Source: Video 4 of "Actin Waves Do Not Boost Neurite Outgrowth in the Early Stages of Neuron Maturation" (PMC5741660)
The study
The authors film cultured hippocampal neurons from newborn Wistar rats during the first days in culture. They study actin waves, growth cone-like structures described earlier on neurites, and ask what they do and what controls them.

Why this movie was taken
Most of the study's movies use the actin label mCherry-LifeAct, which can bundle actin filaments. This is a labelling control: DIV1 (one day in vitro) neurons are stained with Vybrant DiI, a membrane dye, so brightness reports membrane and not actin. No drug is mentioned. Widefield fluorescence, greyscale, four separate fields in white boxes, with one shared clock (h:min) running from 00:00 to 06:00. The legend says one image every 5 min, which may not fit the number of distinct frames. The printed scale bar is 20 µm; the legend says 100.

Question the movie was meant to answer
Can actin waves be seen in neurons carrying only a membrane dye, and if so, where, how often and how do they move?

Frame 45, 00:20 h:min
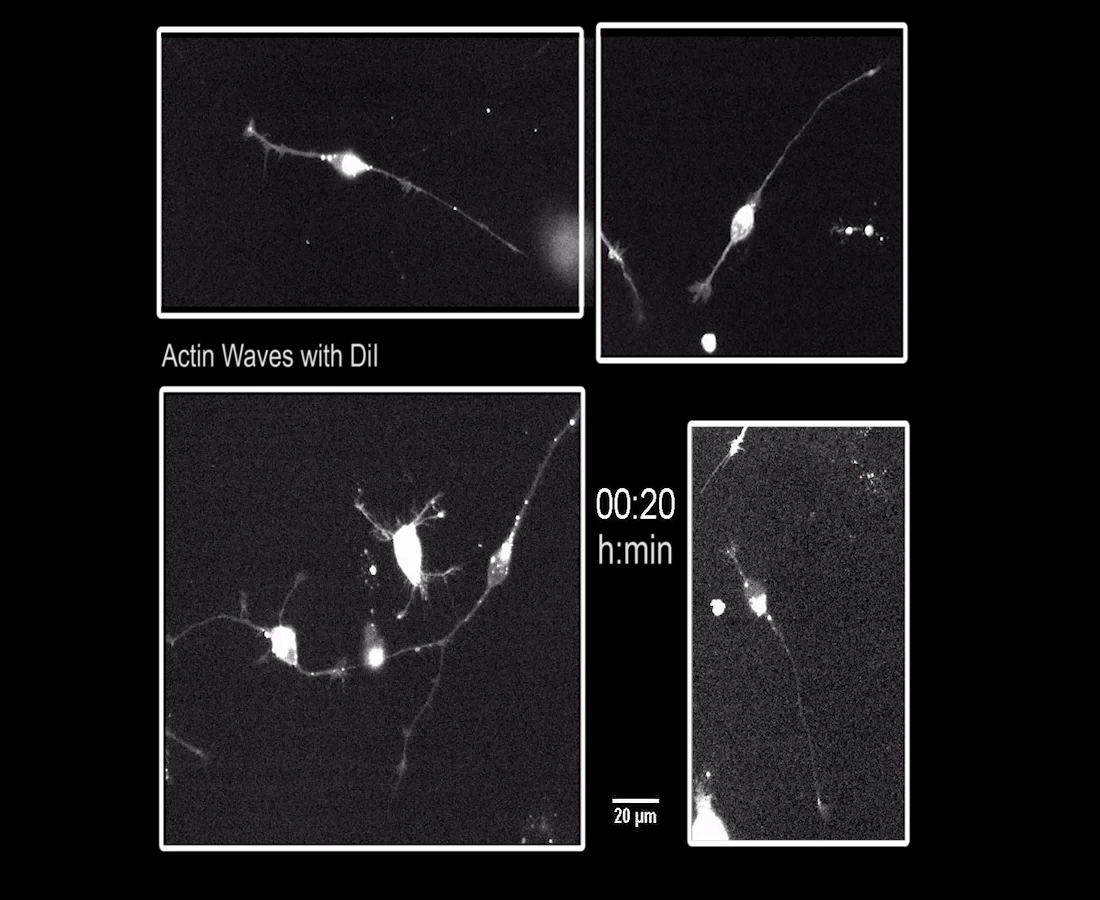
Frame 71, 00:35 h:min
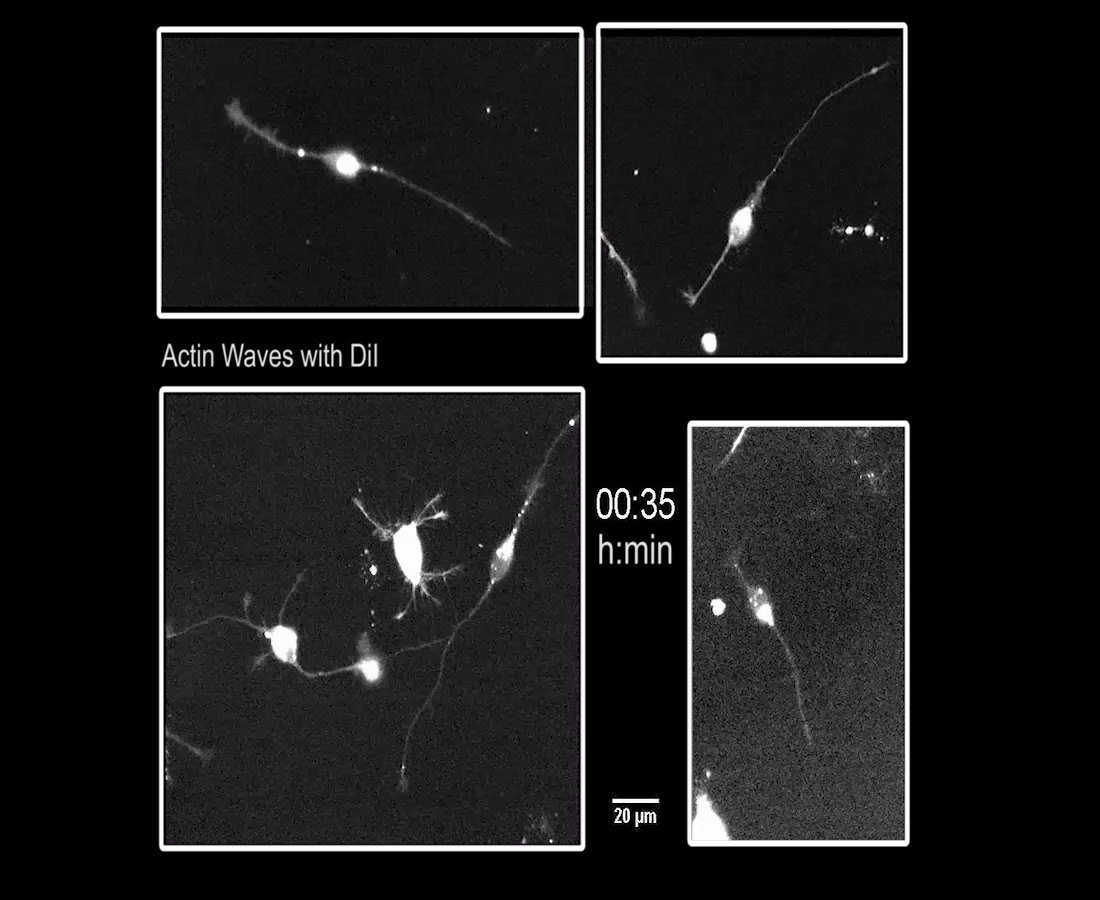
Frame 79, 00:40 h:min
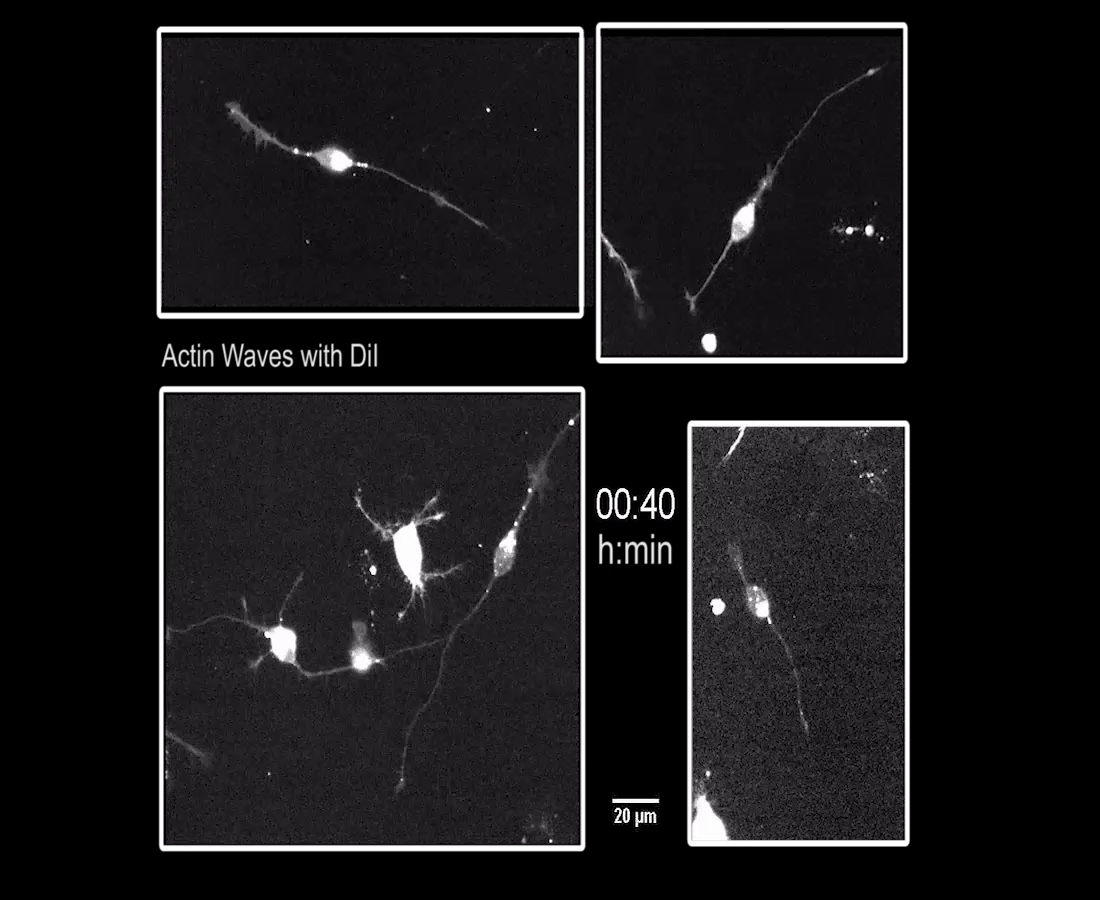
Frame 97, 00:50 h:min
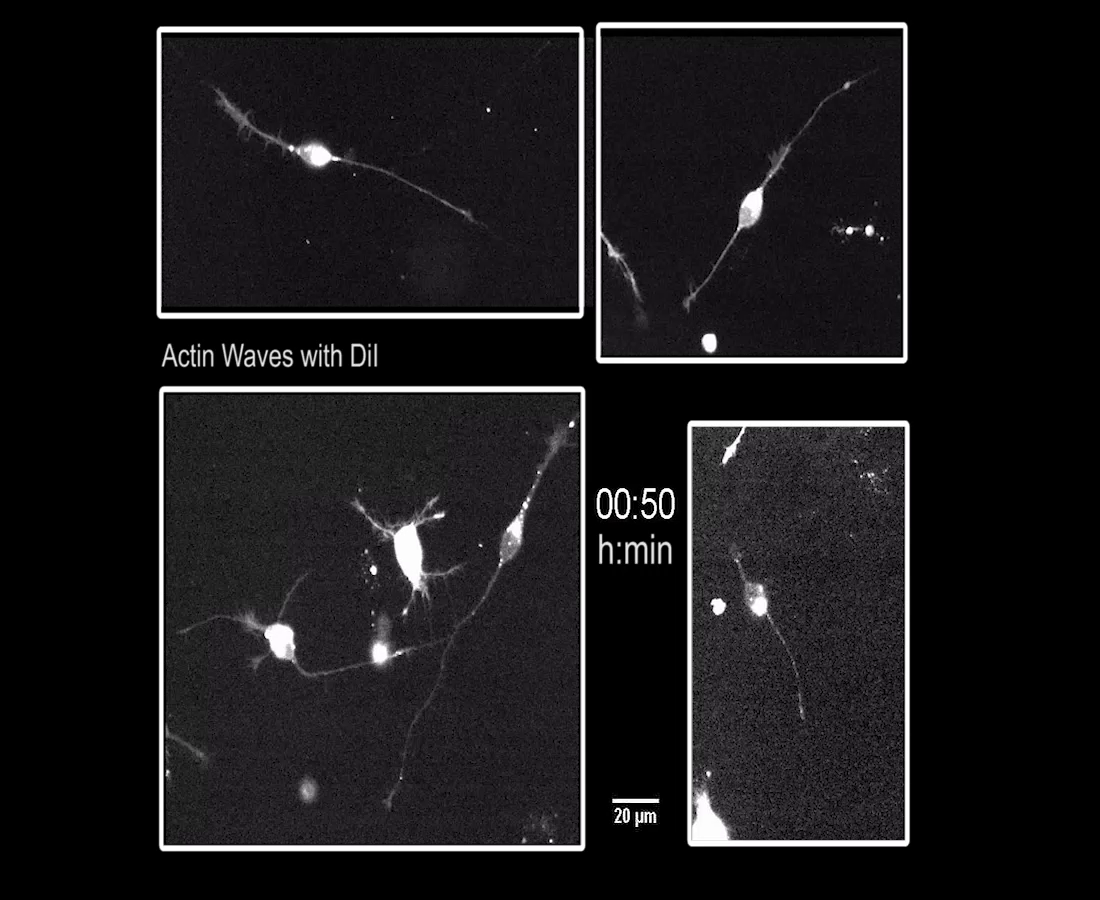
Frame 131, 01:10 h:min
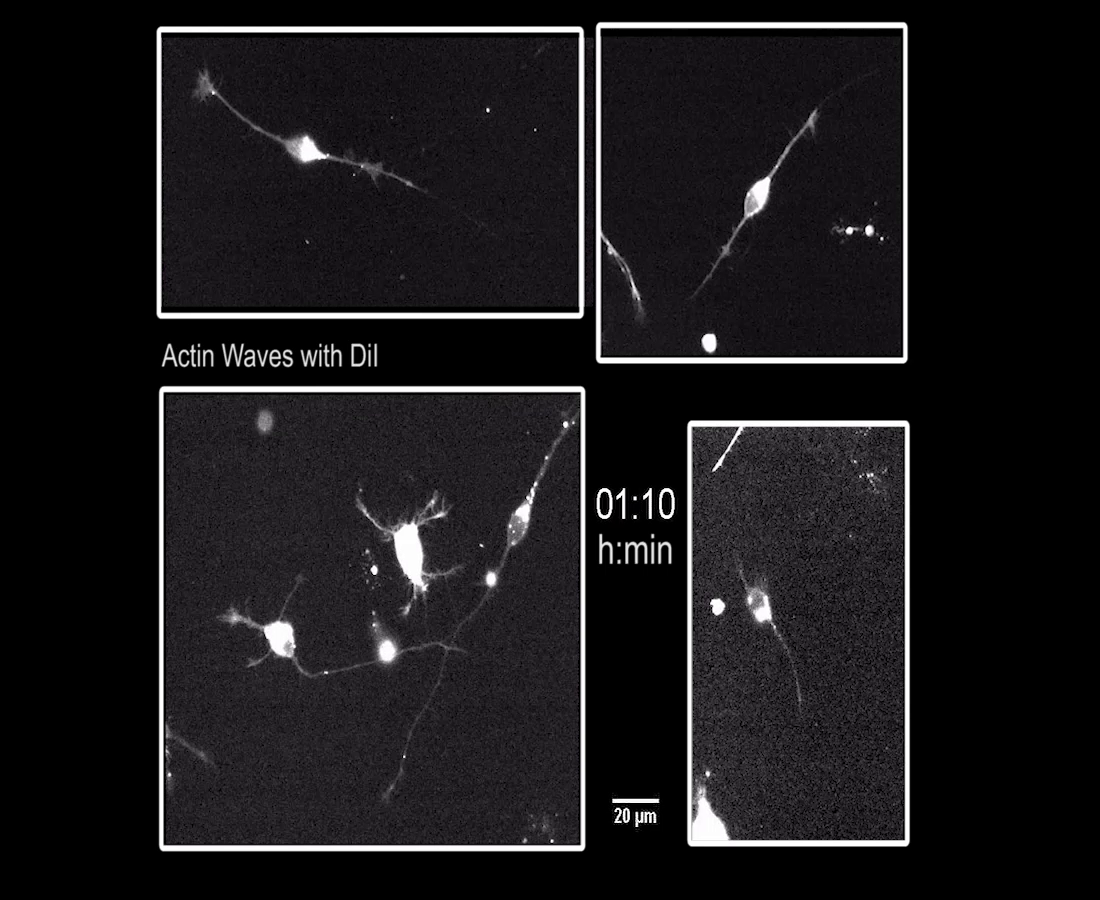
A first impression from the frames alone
Fixed widenings lie where the cell body used to sit, so they may be adhesion footprints left by a departing soma. Seen: the upper right swelling keeps one substrate position from about 02:15-02:30 to 06:00. Judged by eye on the contact sheets, that position is within a few micrometres of the soma at about 01:00-01:35, before the soma moved down. The upper left tuft, fixed from about 00:50, lies close to where that soma sat at about 00:20-00:35. Nearby debris spots do not move, so stage drift does not explain this. Inference: a moving soma leaves an adherent patch of membrane, with or without cytoplasm, that stays on its trailing neurite while later waves run through it. The notes called these structures anchored remnants or nascent branches but did not link them to former soma positions. The crossing neuron's soma left no obvious footprint, so any effect is not universal.

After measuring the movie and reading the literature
Fixed neurite tuft predates the passing cell body
Two spots on two young rat neurons stay fixed on the dish while the cell body slides past; one of the two was already there before the cell body reached it during filming, and the origin of the other was not filmed.

The reader saw two fixed structures on two DiI-stained neurons whose cell bodies slide along their neurites, and proposed that the departing soma leaves them as adhesion footprints. What would decide this, footage from before the soma first arrived and an adhesion or interference image, is not available. Cause and composition are therefore untested.

The structures are real, 2 of 2. The movie holds 73 distinct images, and after correcting a drift of at most about 4 px both appear as vertical bands beside a wandering soma; the fixed-width search recovers both. Upper right lies within 2 µm of the soma centroid at 01:00-01:50, upper left about 3 µm from it at 00:20-00:35. The geometry judged by eye is right.

In 1 of 2, the causal reading fails. The upper left tuft is already there at 00:00 with no soma overlap, in the same place and shape as after passage: r = 0.94 at zero shift, against a maximum of 0.77 elsewhere. The best false matches lie beside the soma's edge, and the tuft reads 30-36 levels at first against about 20 later, so some glare is present; but a dark column separates tuft from soma. It outlasts retraction of the neurite end past it. An earlier visit before filming cannot be excluded. It may be protrusion or stained debris.

In the other, the origin is unseen. At upper right a widening is already exposed at 00:10-00:40; the soma returns for some 80 min and leaves again. The dwell the reader named did not first make it, but about 85% of the site is under the soma in the first image. The site dims by about half after 02:10, brightens as a wave crosses at 04:30, and falls back, so it is not clearly inert. Shape matching here is unspecific.

Coincidence with the soma path is weak evidence: 70% and 40% of the long-exposed shafts had been under the soma. The upper left soma travels about 58 µm with no second clear site, and the crossing neuron leaves none by eye. Fixed side structures occur without a crossing soma in 2 of 4 other movies, one of them weak.

The paper uses this movie only to show waves with a membrane dye. The nearest opened paper, PMC3062553, describes transient rear bulbs in migrating neurons and cites fibroblast footprints. What is left is one unresolved site in one cell.

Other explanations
1. Footprint shed by a departing soma. FOR: 2 of 2 sites lie under earlier soma outlines and emerge as the soma's rear clears them. AGAINST: 1 of 2 precedes contact. Path coincidence is weak evidence: 70% (upper left) and 40% (upper right) of long-exposed shaft had been under the soma. The upper left soma travels about 190 px (58 µm) with no second clear fixed site; the crossing neuron shows no obvious one (by eye). Upper left 4% (only through a visit before filming), upper right about 30%.
2. Nascent branch or fixed filopodial tuft. FOR: Video 1 has a long-lived one; upper right brightens about 50% as a wave crosses, then falls back (668, 1062, 788), as continuity or simple overlap would give. AGAINST: no branch grows out by 06:00. About 45%.
3. Stained debris. FOR: upper left keeps its shape and near-constant brightness; a fixed dot lies 6.5 µm away and a faint streak nearby. AGAINST: it abuts the shaft; upper right is in line with its shaft and changes brightness. Upper left about 45%, upper right 10%.
4. Drift, codec ghost or repeated frames: drift corrected; the tuft is in the first two distinct images. Below 2%.

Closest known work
NEAREST OPENED: PMC3062553 (passages): migrating SVZa neurons transiently show bulbs of membrane and cytosol at the cell rear that usually resolve; its introduction cites fibroblasts leaving membrane footprints. Same: membrane at the rear of a translocating soma. Different: transient; here fixed for hours, and 1 of 2 precedes the soma. Left as new: only the upper right site, 1 neuron, re-covered and re-exposed, origin unknown.
PMC11473597, opened (passages): migrasomes, about 2 µm vesicles on retraction fibres left by migrating cells. Same: membrane left on substrate. Different: formed behind the cell, vesicular.
PMC5532600, abstract only: swelling ahead of the soma in migrating cortical neurons. Different: moves with the cell, not anchored.
PMC6168249, abstract only: actin blobs stall at dendrite branch sites. Same: fixed sites on a shaft. Different: actin label, in vivo, branches emerge in minutes.
PMC5372798, abstract only: geometry and actin waves; no footprint in the abstract.

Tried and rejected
Drift and duplicate frames: cannot explain the fixed sites. Soma glare as the whole 00:00 tuft signal: rejected by the dark column and halo levels, though the extra 10-16 levels at 00:00-00:05 may be glare. Off-shaft shape correlation for upper right: unspecific (wave gives 0.78); shift matching shows place, not identity. Off-shaft null for upper left returned NaN; not rerun because the call budget was nearly used up. At 00:45 the match falls to 0.51 because the soma still overlaps the window. A second fixed wide site along the soma paths: none convincing. Videos 1, 2, 3, 5 as repeats: no soma translocates.

